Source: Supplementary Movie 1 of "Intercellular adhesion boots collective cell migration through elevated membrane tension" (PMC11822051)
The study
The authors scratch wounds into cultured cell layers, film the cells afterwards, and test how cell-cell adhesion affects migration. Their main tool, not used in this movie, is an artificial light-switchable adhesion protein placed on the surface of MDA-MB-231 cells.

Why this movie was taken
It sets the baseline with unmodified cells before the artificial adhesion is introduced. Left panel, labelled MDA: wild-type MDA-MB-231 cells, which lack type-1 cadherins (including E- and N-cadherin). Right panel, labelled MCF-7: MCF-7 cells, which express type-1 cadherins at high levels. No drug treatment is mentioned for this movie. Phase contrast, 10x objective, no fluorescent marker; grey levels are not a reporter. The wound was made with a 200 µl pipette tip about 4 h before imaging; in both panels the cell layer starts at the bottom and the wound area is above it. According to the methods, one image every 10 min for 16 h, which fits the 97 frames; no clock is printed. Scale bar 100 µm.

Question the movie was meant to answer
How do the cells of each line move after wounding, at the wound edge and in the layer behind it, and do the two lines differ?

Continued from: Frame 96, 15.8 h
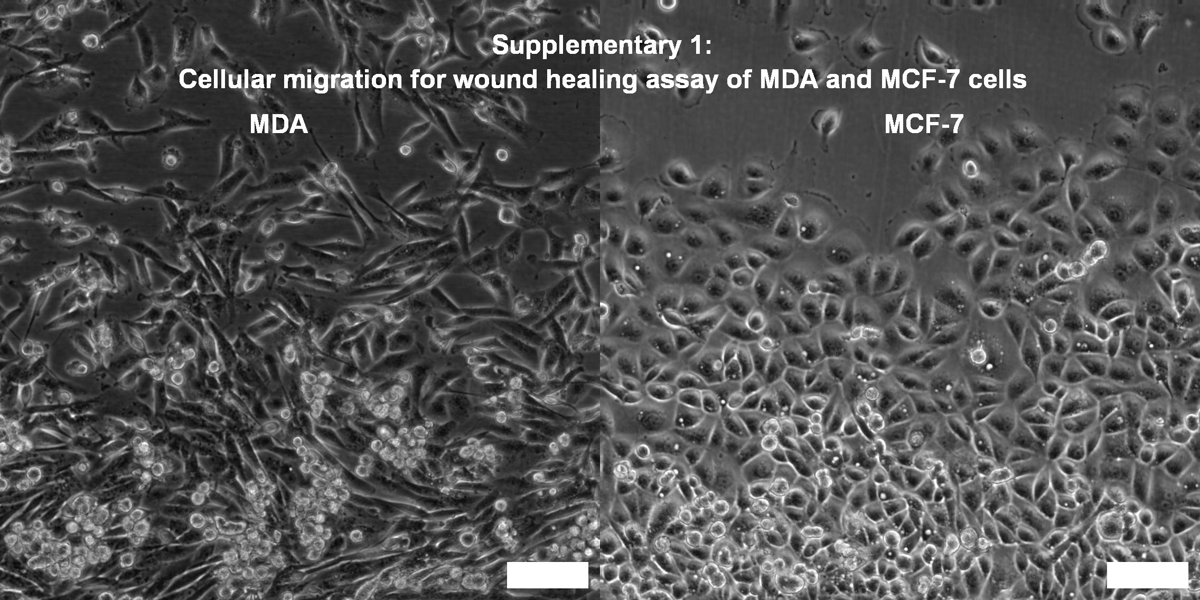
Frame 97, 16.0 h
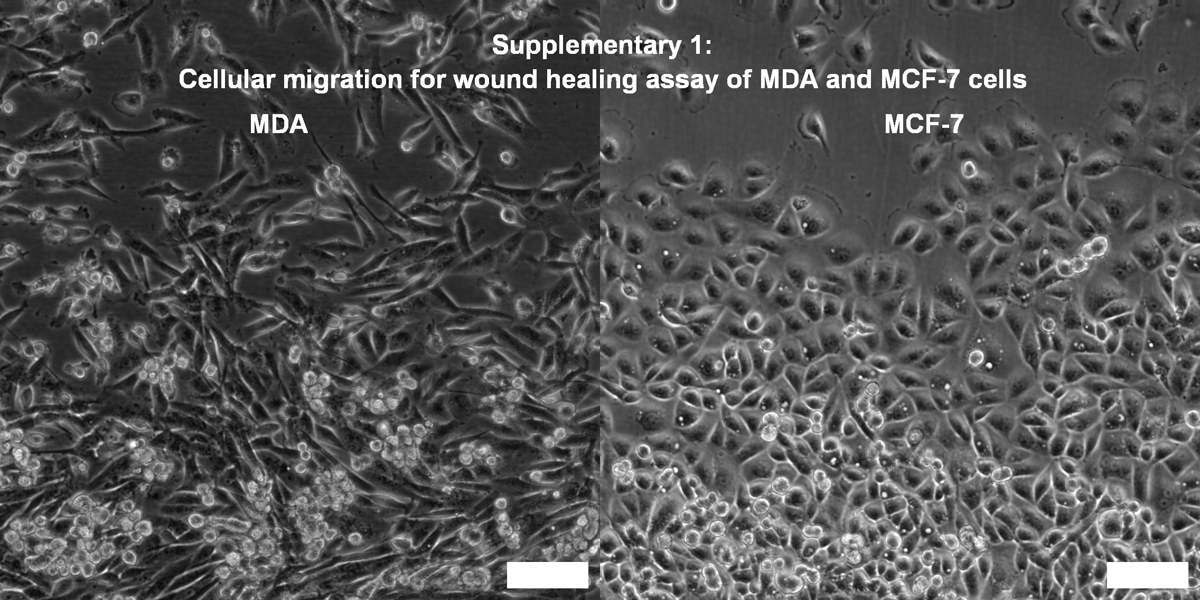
The MDA cells end the movie as they began, motile but weakly coupled. In these last 10 min, spindle cells lying end to end across the bay lose contact, leaving about 30 µm between them, probably because adhesions at their tips released. Beside the bridge, a rounded cell elongates toward a ruffled neighbour, while the clump at the base tightens again. The layer edge does not visibly advance.

The MCF-7 sheet stays continuous with almost no gain; its teardrop-shaped outlier shifts only about 15 µm, drawing out a pointed tail.

Across 16 h, MCF-7 cells mostly moved as a joined sheet, with rows behind following, divisions absorbed and occasional escapes, though later progress slowed. MDA cells changed partners, aligned locally and built reversible bridges. Their crowded edge still reached about as far into the wound, by spreading, joining wound cells and probably dividing, while the deeper layer hardly drifted outward. Cadherin coupling is a plausible cause of the difference, but these lines differ in much else; manipulating adhesion within one line would test it.

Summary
MCF-7 cells respond to the free edge as a joined sheet. Front cells crawl behind lamellipodia, and rows behind follow without opening gaps, probably because cadherin junctions transmit pull. Measured against fixed marks on the substrate, the front moved roughly 280-360 µm in 16 h: about 23 µm/h until 10 h, then about 17 µm/h, with a central bay stalled at about 11-14 h. Field shifts of about 10-20 µm (6.2, 8.5, 14.2 h, and briefly 13.3 h) inflate some single intervals, but slow opposite drift cancels them overall. The sheet took probable divisions back into its edge (5.7-7.7, 14.3-15.8 h) and repeatedly released front cells (from 4.2, 9.7, 10.3 and 11.3 h).

MDA cells polarise more individually. They built a loose bridge to cells already in the wound by 6.2 h, then thinned and rebuilt it (7.0, 11.8, 12.5, 13.3 h), as contacts formed and yielded. Steps small in most intervals added up: the crowded zone extended raggedly by about 180-300 µm, through spreading, joining wound cells and probably division.

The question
The lines differ in how they move, hardly in how far their edges get. At the edge, MCF-7 cells advance together, although outliers leave and some rejoin (10.0, 13.3 h); MDA cells extend separately and exchange partners, without a continuous front. Behind the edge the contrast is just as clear. In the original layer, speeds are similar (about 15 µm/h for MCF-7, 17 for MDA), but net outward drift is about 10 against 4 µm/h, and the share of motion in one common direction about 0.7 against 0.2. MCF-7 coordination is strongest early and falls from about 15 to 7 µm/h of outward drift. Texture was followed rather than nuclei, so loose rounded cells contribute. The movie cannot show that cadherins cause the difference, and wound cells present from the start flatter MDA closure. In other work, MDA-MB-231 cells given E- or P-cadherin entered a scratch as clusters rather than singly, yet closed it in similar time (PMC2656544). That supports adhesion setting the pattern more than the final closure.

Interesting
First, MCF-7 front cells escape despite high cadherin, often from thin projections, and some rejoin. Traction may locally exceed junction strength. I am confident of the escapes, unsure of the cause. Not every lone cell is an escapee: from about 7.5 h others enter from the far side, probably the opposite margin, and one carries a granular body to the front (9.0-10.0 h). E-cadherin imaging with traction microscopy, or lowering myosin activity, would test the cause.

Second, rounded MDA cells, in small groups at 0.0 h, form clumps up to about three times larger by 10.0 h, and these loosen and regroup within tens of minutes. Other adhesion molecules could hold them weakly; MDA-MB-231 also makes only loose spheroids (PMC13116449). Loose, dying or dividing cells could also collect passively; the authors' reply to reviewers mentions dead cells from wounding lying on the layer in another recording. Viability dyes, nuclear tracking and calcium removal would separate these.

Third, MDA spindle cells form parallel bundles, obvious at 13.3 and 16.0 h, without type-1 cadherins, while the layer shows little common direction of travel. Crowding and contact guidance may align shape without coordinating movement. Velocity correlation from tracked nuclei at varied densities, compared with shape alignment, would test it.

